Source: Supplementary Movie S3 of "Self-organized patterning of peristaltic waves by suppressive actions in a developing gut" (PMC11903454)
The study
The authors use the caecum of chicken embryos, a paired straight tube at the midgut-hindgut border, to ask how the sites where peristaltic waves start are positioned along the gut. They film caeca kept in culture, either whole or cut up.

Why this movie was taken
An embryonic day 12 (E12) caecum was cut along its axis into eight pieces, labelled P1 to P3 (proximal) and D1 to D5 (distal), placed left to right in a PDMS canal (internal dimensions 0.8 mm × 1 mm) to prevent drift. There is no fluorescent marker described; the tissue is seen by ordinary light under a stereo microscope. Pieces were cultured at 36 °C for 2-4 h before filming, and images were acquired every 1 s. The clock runs from 00:00 to 19:55, most likely minutes:seconds (units not printed). No scale bar.

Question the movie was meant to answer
What contractile activity, if any, does each region show when separated from its neighbours, and how do the regions compare?

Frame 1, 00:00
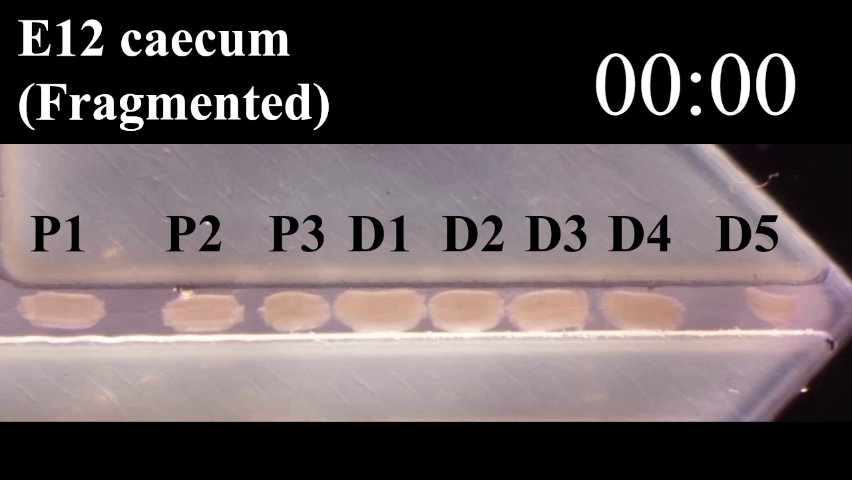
The caecum is a blind-ended tube with an epithelial lining, surrounded by mesenchyme, a circular smooth muscle layer and developing enteric neurons. In embryonic gut generally, peristalsis is largely muscle-driven at first: a local group of cells depolarises, calcium enters the smooth muscle, and excitation spreads through electrically coupled neighbours as a travelling ring of constriction. Interstitial cells of Cajal (ICCs) act as pacemakers in mature gut, but how far they do so in this E12 tissue cannot be judged here.

In an intact tube, a fast site can capture slower ones and hide their own rhythms. Cutting the caecum into eight breaks that coupling, so any rhythm a piece shows must arise within it. The test is whether this ability is confined to certain regions or widespread, and whether intrinsic rates differ along the axis.

At the start, the fragments have rounded into compact, intact-looking plugs after their hours in culture. P1 and P2 are slender, D1 to D4 fuller, and D5, the blind tip, is the smallest. P3 to D3 lie almost end to end, so a neighbour could passively push another, but tissue continuity is gone. One frame cannot tell whether any muscle is contracting or at rest.

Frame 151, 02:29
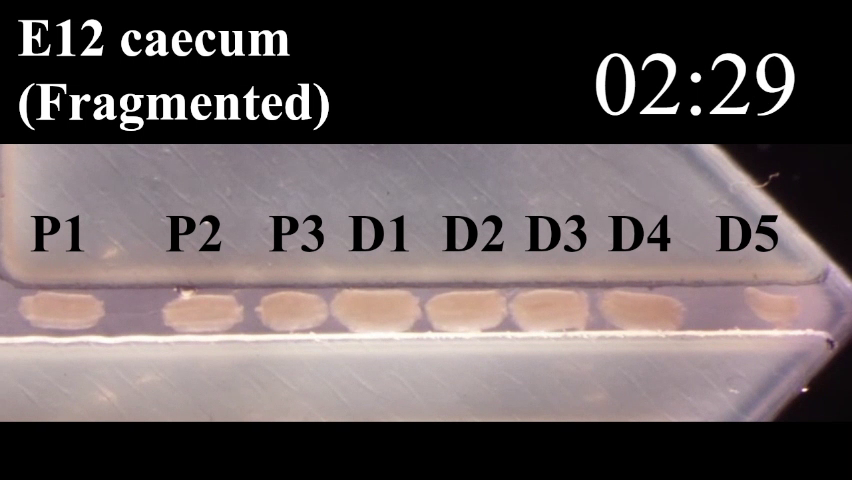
Muscle in all eight separated pieces contracts and relaxes on its own within the first two and a half minutes. P1 squeezes three times (about 00:33, 01:15 and 01:55), lengthening by roughly 8% each time, P2 three times (00:27, 01:19, 01:59), and P3 (00:23, 01:39), D1 (01:05, 02:09), D2 (00:39, 02:11) and D4 (near 00:45 and 02:00) about twice. D3 contracts near 01:27. D5 shows only faint events, a slight brightening of the tissue with a small advance of its near end, near 00:45, 01:35 and 02:29.

A piece lengthens and looks denser as it narrows, as circular muscle would produce by squeezing a nearly constant volume; it then eases back over about 20 s, so healing or swelling is unlikely. In P1 and D1 each squeeze starts near the distal cut end and sweeps proximally, taking about 12 s to cross most of D1, so excitation still spreads within a piece although the link between pieces is cut.

D1's squeeze at 02:09 also shifts P3 bodily a little proximally, so neighbours can push one another. At 02:29 D2 is still relaxing and P3 is already back near its resting length.

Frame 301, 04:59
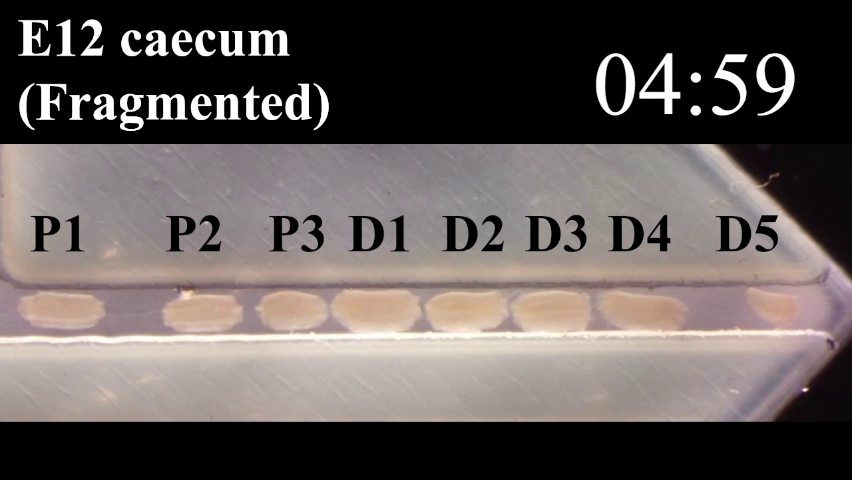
Every piece keeps contracting, and the pieces differ in pace. P1 squeezes four times in this interval (02:43, 03:19, 04:01, 04:35), P2 three times (02:51, 03:27, 04:07) and D4 about three times, while P3 (02:47, 04:07), D1 (03:21, 04:33) and D2 (03:49, 04:39) manage two each. D3 contracts at about 02:33-02:53, in an irregular double event, and again at 04:35. D5 still contracts only weakly, near 03:19, 04:05 and 04:49.

D2 is longest around 03:45, when D3 is short and blocky, and D3 is drawn out at 02:55, when D2 is resting. Two neighbours out of step fit separate intrinsic rhythms, since cutting has removed the electrical coupling that would normally let one site entrain the next. Near 04:35 D3, D1 and P1 contract together, and D2 follows within seconds. Rhythms of different length must overlap sometimes, so this need not mean coupling, although a lengthening piece could still press on the next one.

Fronts in P1 and D1 again run from distal to proximal, whereas in P2 they start near the proximal end and run distally. The site where excitation begins therefore differs from piece to piece.

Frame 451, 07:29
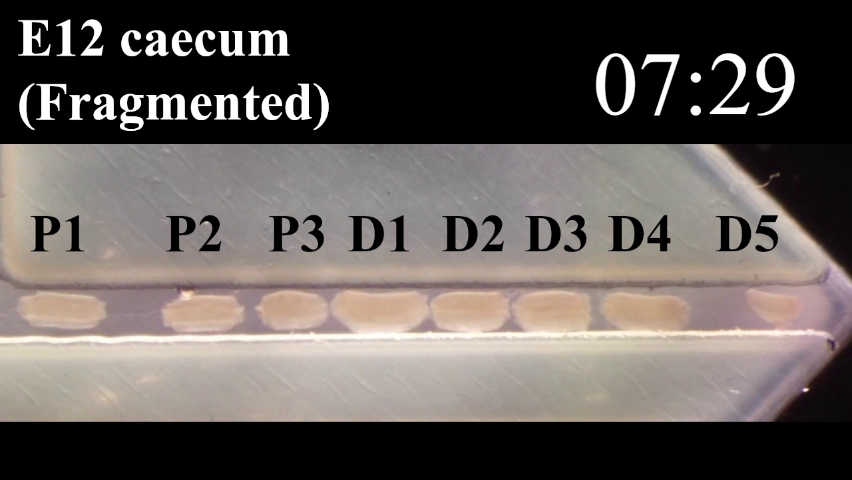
P1 changes the place where its contractions begin. Up to 05:11 each squeeze starts near its distal cut end; from 05:59 the front starts nearer the proximal end and runs the other way, with no break in the rhythm (05:11, 05:59, 06:37, 07:17). More than one site in this short piece can therefore lead, whether the initiating cells are muscle or ICCs.

D1 squeezes at 06:19 and 07:27 after a pause of over 100 s since 04:33. At 07:29 it is near its longest and tapers toward D2, having been at rest until about 07:20, which is too fast for growth or healing. D2 is relaxing then, so D1's own circular muscle is the likelier cause, and D2's near end now lies farther distally, as a push from D1 would leave it.

D2 behaves unusually early on: after its contraction at 04:39 a second, slow squeeze travels back from its distal to its proximal end over about 20 s (04:55-05:20), perhaps re-excitation from the far end, followed by events at 06:05 and 06:57. P2 contracts four times, D4 and D5 three times, and D3 (05:39, 06:43) and P3 (05:29, 06:31) twice. Activity is thus present in every piece.

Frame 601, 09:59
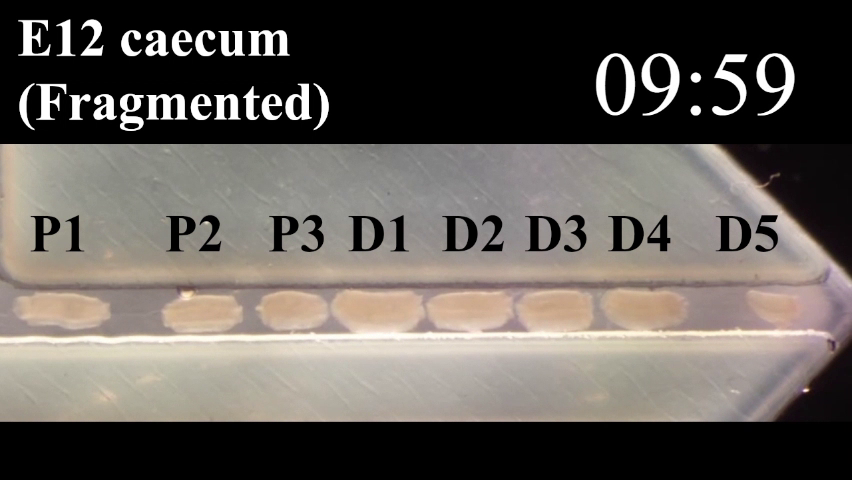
P1 beats steadily at about 40 s intervals, contracting at 08:07, 08:47, 09:19 and 10:01. At 09:59 it is near its longest, about 9% above rest, with a shallow waist: the front has begun toward the proximal side and is moving distally, as a travelling ring of active circular muscle would. A wide gap separates P1 from P2, so the excitation must arise within the piece, though whether muscle cells or ICCs start it cannot be seen.

The other pieces are active too. P2 contracts at 08:01 and then twice in quick succession (08:55 and 09:09), so its muscle can recover within about 14 s. P3 squeezes at 07:37 and 09:03, D1 at 08:29 and 09:45, D2 at 07:49, 08:53 and 09:55, D3 at 07:53 and 09:01, and D5, still weakly, near 07:55, 08:47 and 09:37.

D4 now carries slow travelling squeezes that start near its proximal end at about 08:00, 08:47 and 09:25 and take 30-40 s to reach the other end, far slower than the 4-8 s crossing in D1 or P1. Poorer coupling within D4 could explain this, but that is a guess. D2's lengthening at 09:59 coincides with a distal shift of D3, probably a push.

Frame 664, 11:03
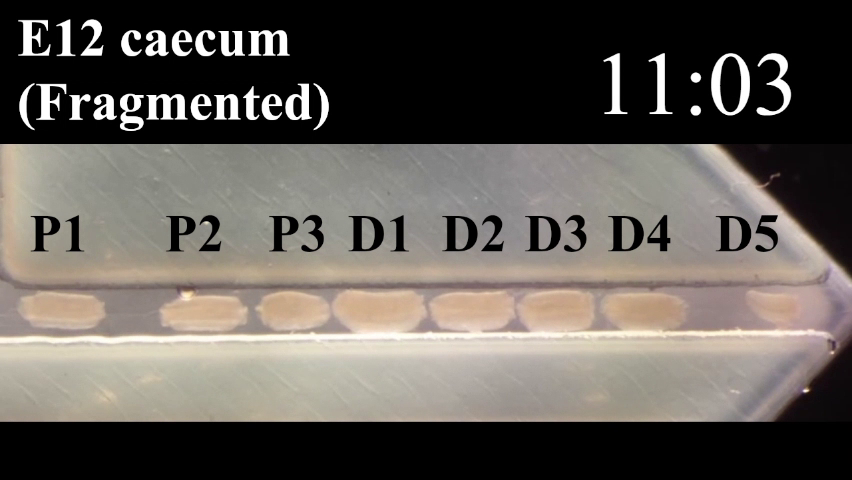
P2 contracts at 10:11 and again at 11:01, two successive squeezes about 50 s apart with relaxation between. Open gaps separate P2 from both P1 and P3, so passive pushing is unlikely.

P1 relaxes from its squeeze at 10:01, regaining most of its resting shape within about 10 s, and contracts once more at 10:33, still with the front starting on the proximal side. D1 lengthens at 10:49-10:51 while P1 and D2 are compact, then eases by 11:03. D2 contracts about 8 s after D1, at 10:57, and is still long at 11:03. D1 could have triggered D2 by pushing on it, but the delay between them has varied from a few seconds to more than a minute in earlier cycles, so chance is at least as likely.

P3 squeezes at 10:11 and is starting again at 11:03, D3 contracts at 10:15, and another slow front crosses D4 from its proximal to its distal end between about 10:15 and 10:50. D5 contracts at 10:27 and again, very weakly, near 11:00. All eight pieces therefore remain active, with P1, P2, D4 and D5 beating more often than the middle pieces.

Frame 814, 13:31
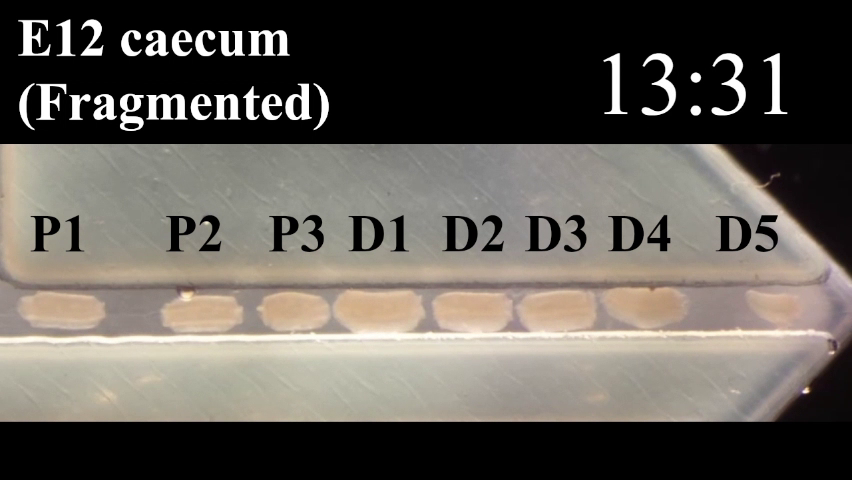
P1 again starts its contractions near the distal cut end and now beats slightly faster, about every 36 s (11:17, 11:55, 12:35, 13:09), so its leading site has switched back. P2 contracts at 11:47, 12:29 and 13:11, P3 at 11:07 and 12:35, D1 at 11:47 and 12:43, D2 at 12:13 and 13:15, D3 at 11:25, 12:17 and 13:13, and D5 at 11:47, 12:41 and 13:31, more strongly than before. D1's 56 s between squeezes is a real interval, with no intervening beat.

D4 changes position as well as shape. During a slow squeeze at 11:17-11:45 it settles against the canal wall above it and its rounded lower side comes into view, and it stays there, so the bulge at 13:31 mainly reflects this lasting shift, probably a roll or lift of the whole piece. Slow fronts still cross D4 from proximal to distal; the narrowing of its near end at 13:31 is the start of another one. D5 also settles into a straighter pose near 11:40.

D1 lengthens toward D2 at 11:51 and 12:43, and D2's resting position has moved distally by several per cent of its length since 09:59. Repeated pushes from D1 probably drive this.

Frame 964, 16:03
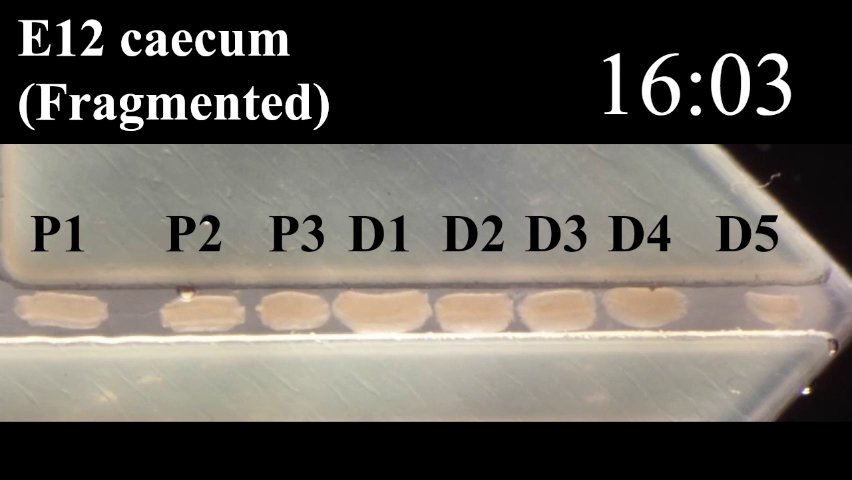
Contraction continues in all eight pieces, with no sign of fading 16 minutes into the recording. P1 squeezes five times (13:43, 14:17, 14:49, 15:23, 16:01), now about every 34 s, and P2 four times (13:47, 14:27, 15:15, 15:57). D5 contracts at 14:23, 15:13 and 16:03, each time growing denser and pushing its near end out slightly, so the distal end of the caecum clearly has its own rhythm, near 50 s. P3 (13:49, 14:19, 15:37) and D1 (13:39, 14:35, 15:59) squeeze three times, and D2 (14:25, 15:41) and D3 (14:19, 15:15) twice.

P1, P2, D1 and D5 all contract within a few seconds of 16:00. This probably reflects chance overlap, since P1's beats at 14:17, 14:49 and 15:23 had no D1 partner within 12 s and its period differs from the others.

D4's front that began near 13:31 reaches its distal end by about 13:50 and the narrowed end fills out, confirming that the narrowing was an active squeeze. The next front, from about 14:09, fades before reaching the far end, while the one at 14:55-15:10 meets activity coming from the distal end. Conduction within D4 can therefore fail.

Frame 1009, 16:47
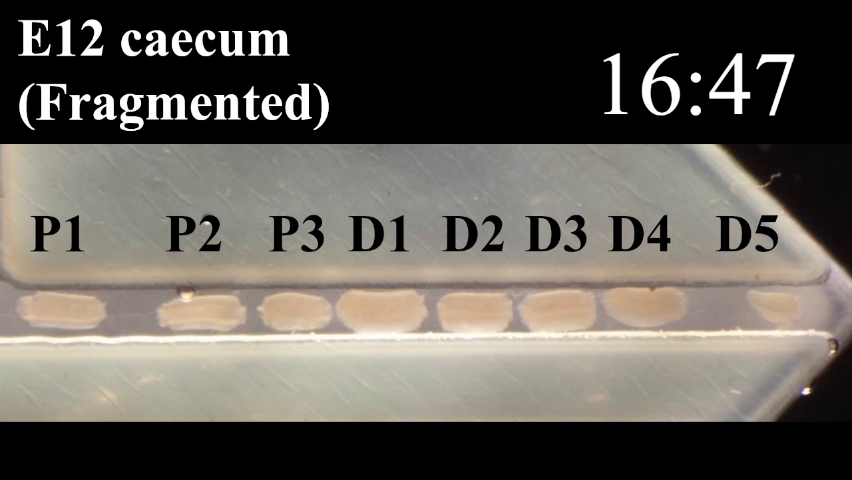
D1 relaxes after the contraction seen at 16:03: by 16:47 it is shorter and its distal end has withdrawn from D2, as relaxing circular muscle and elastic recoil would produce. D2 does not contract in this interval. P1 relaxes, squeezes again at 16:39 and is almost back to rest by 16:47, whereas P2 is just reaching the peak of a new contraction, about 7% longer than a few seconds earlier, with open space at both ends. P1, P2, D1 and D5 had contracted almost together near 16:00 and have now diverged, which supports chance overlap of separate rhythms.

P3 contracts at 16:31, when D1 is not extended, so a push from it is unlikely. D3 contracts at 16:11, with the front running from proximal to distal.

D4 squeezes between about 16:11 and 16:21, but this time the front starts at its distal end, runs proximally and crosses in about 12 s, much faster than its usual slow proximal-to-distal sweep. The piece can evidently be paced from either end, and its conduction speed is not fixed. D5 is relaxing from its contraction at 16:03.

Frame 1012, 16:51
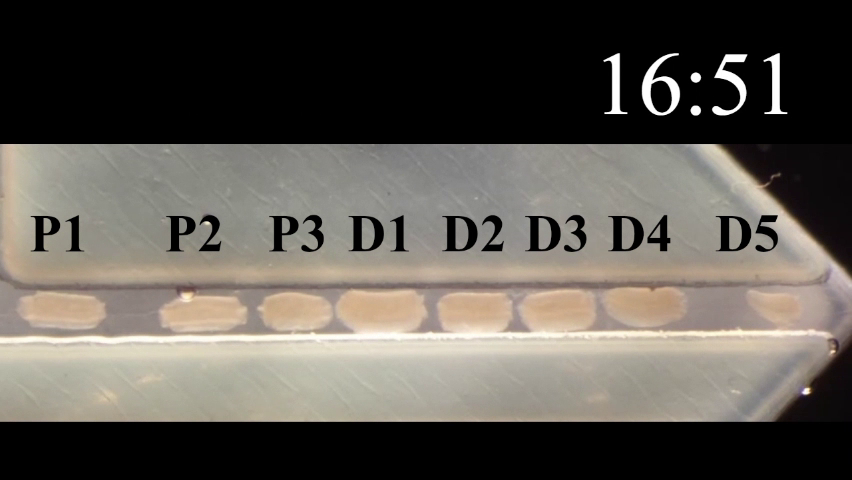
P2 is already relaxing. Its contraction rose within about 2 s to a peak at 16:47, and by 16:51 the piece has lost roughly half of the added length, as its muscle lets go and the tissue recoils. The squeeze proposed in the last note was therefore real and brief.

At the other end of the row D5 is just starting a contraction: its tissue looks slightly denser, with its near end barely moving so far. P1 is completing its recoil from 16:39 and changes only slightly, while P3 and D1 to D4 hold nearly the same outlines.

That one piece relaxes as a distant one begins, while the pieces between them rest, again fits separate rhythms. The steadiness of the resting pieces also shows that outlines barely vary when no contraction is under way, so the larger changes seen elsewhere are real tissue deformations.

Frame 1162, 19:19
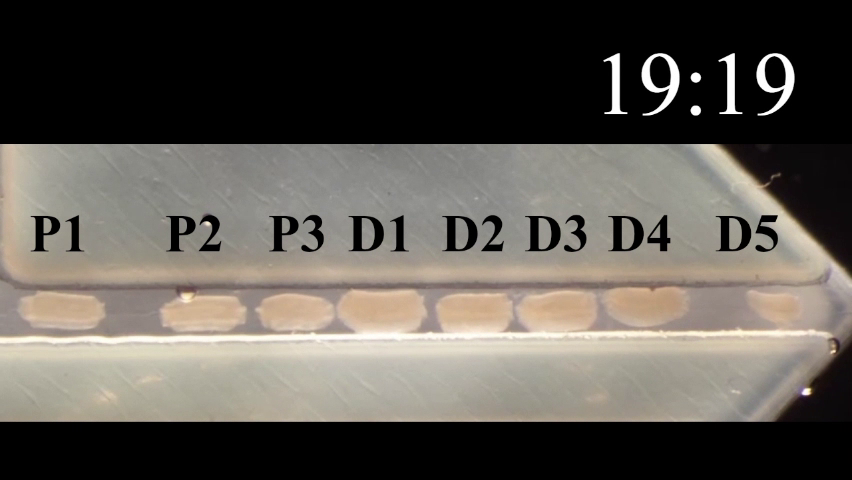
D1 contracts only once here, at 18:05, after a pause of more than two minutes, but strongly. The squeeze starts at its distal end and within about 6 s reaches the proximal side; the upper side is drawn in deeply near the middle and the piece lengthens by about 12%. D2 is at rest and is touched by D1's advancing end, but contracts only about 40 s later. P3 shifts slightly at the same moment, so D1 pushes both neighbours. D1 is nearly back to rest by 18:31.

D2 also contracts rarely now (17:01 and 18:49). By contrast P1 keeps its pace (17:15, 17:49, 18:23, 18:55). P2 squeezes at 17:43 and 18:25 and then twice only 12 s apart (19:01, 19:13), and P3 contracts at 17:39, 18:27 and 19:15. D3 contracts at 17:15 and 18:27 and is beginning again by 19:19. D5 squeezes at 16:55, 17:43 and about 18:19, and is starting its next contraction at 19:19.

Slow fronts cross D4 from proximal to distal at 17:05-17:20 and 18:55-19:10, while one starting near 17:51 dies out before the far end. D4's squarer look at 17:15 is one of these contractions, not tilting.

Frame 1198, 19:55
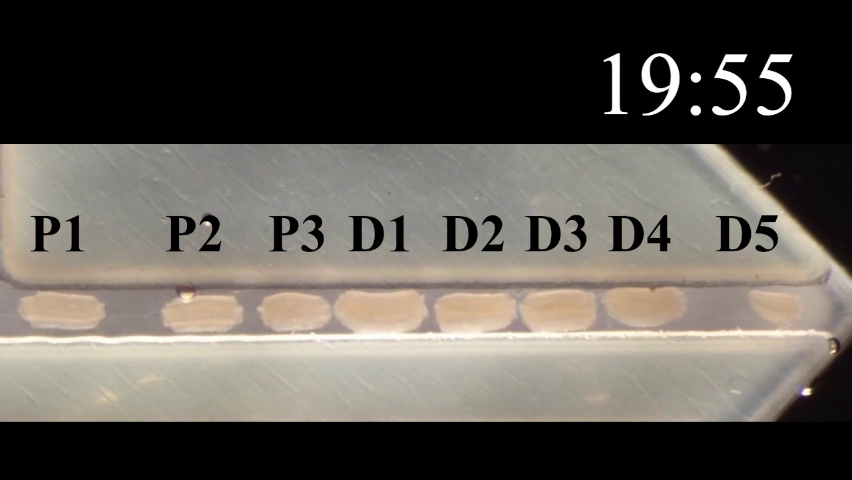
P1 and D1 each complete or nearly complete a contraction, at different times. P1's squeeze starts near its distal cut end at about 19:25, narrows that half by 19:27 and reaches the proximal side by 19:29-19:31; the piece is compact again by 19:39. D1 rests until about 19:35, then lengthens by roughly 13% to a peak near 19:41, with its upper side drawn in, and has recovered about two-thirds of the way by 19:55. The squeeze thus takes about 6 s and the recoil 15 s or more.

P2 and P3, which lie between them, relax from their squeezes at 19:13-19:15 and do not contract again, which argues against a wave passing from P1 to D1. D3 contracts at 19:21-19:23 and D5 at 19:19-19:21, where its wedge shape is an active squeeze that eases by about 19:37. D4 rests after its front reached the distal end near 19:10. D2 begins a new contraction in the last few seconds, about 14 s after D1 began to push on it.

The recording therefore ends with an autonomous rhythm evident in every piece, from P1 to D5. Which cells set the pace, muscle or ICCs, is not visible in an unlabelled movie.

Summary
Embryonic gut peristalsis is driven by muscle: in chick embryos at E7-E9 it needs calcium and continues when nerve activity is blocked [PMC5319669]. Cutting the E12 caecum into eight removes the coupling by which a fast site captures slower ones, so each piece must rely on its own rhythm.

All eight pieces contracted repeatedly, each within about 90 s of the start, lengthening by roughly 5-13% (D5's length was not measured) and recoiling as circular muscle squeezing a nearly constant tissue volume would produce. D5 was faint at first and clear from about 11:45. P1 shortened its period from about 40 s to 34 s, whereas D1 and D2 contracted less often late on but more strongly; D1's upper side was drawn in deeply at 18:05 and 19:41. A squeeze took a few seconds in most pieces, with 15-30 s of recoil. In D4 it usually crept from proximal to distal over tens of seconds. No wave ran down the row.

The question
The movie answers it for this one caecum: rhythm generation survives isolation in every region, and the rates differ. P1 contracted 31 times in 20 minutes (typically every 36 s), P2 about 27 (46 s), P3 18 (68 s), D1 16 (68 s), D2 17 (63 s), D3 18 (64 s), D4 about 23 (48 s) and D5 about 23 (50 s). The fastest pacing lies at the proximal end, a second faster zone at the distal end, and the slowest in the middle. No pair of neighbours kept a fixed phase, although so few cycles could hide weak coupling. In the companion movie of another, intact E12 caecum, about nine waves start near the proximal end and three near the distal end, as expected if the fastest sites lead. Earlier work found that most one-way waves at E12 run from proximal to distal, but saw no fixed zone of origin [PMC8874353]. One caecum cannot establish a general gradient, and the pacemaker cells are not shown.

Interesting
The starting site within a piece is flexible. P1's squeezes began near its distal cut end until 05:11, nearer the proximal end or middle from 05:59 to 10:33, then near the distal end again; D1's always ran from distal to proximal, against the usual direction in the intact caecum, and D4's ran backwards once (16:17). Several sites per piece can probably lead, perhaps favoured by cut ends. Moderately sure. Calcium imaging and further cutting would test this.

D1's squeezes pushed D2, and D2 ended about 13% of its own length farther distally, with D3 shifted too. Yet D2's next contraction came anywhere from 2 to 66 s after D1's, no more regularly than chance. A companion movie labels contractions of a caecal piece as induced by tapping, so touch may be able to trigger muscle; the pushes here may be too gentle or fall in a refractory period. Low confidence. Graded pokes at set phases would test it.

D4 settled against the canal wall at 11:17-11:45 and kept a rounded lower bulge, probably a roll or lift during a squeeze. Its slow, sometimes failing fronts suggest weaker coupling inside this piece, perhaps from damage or lower excitability. Low confidence. Gap-junction staining and calcium imaging would test it.

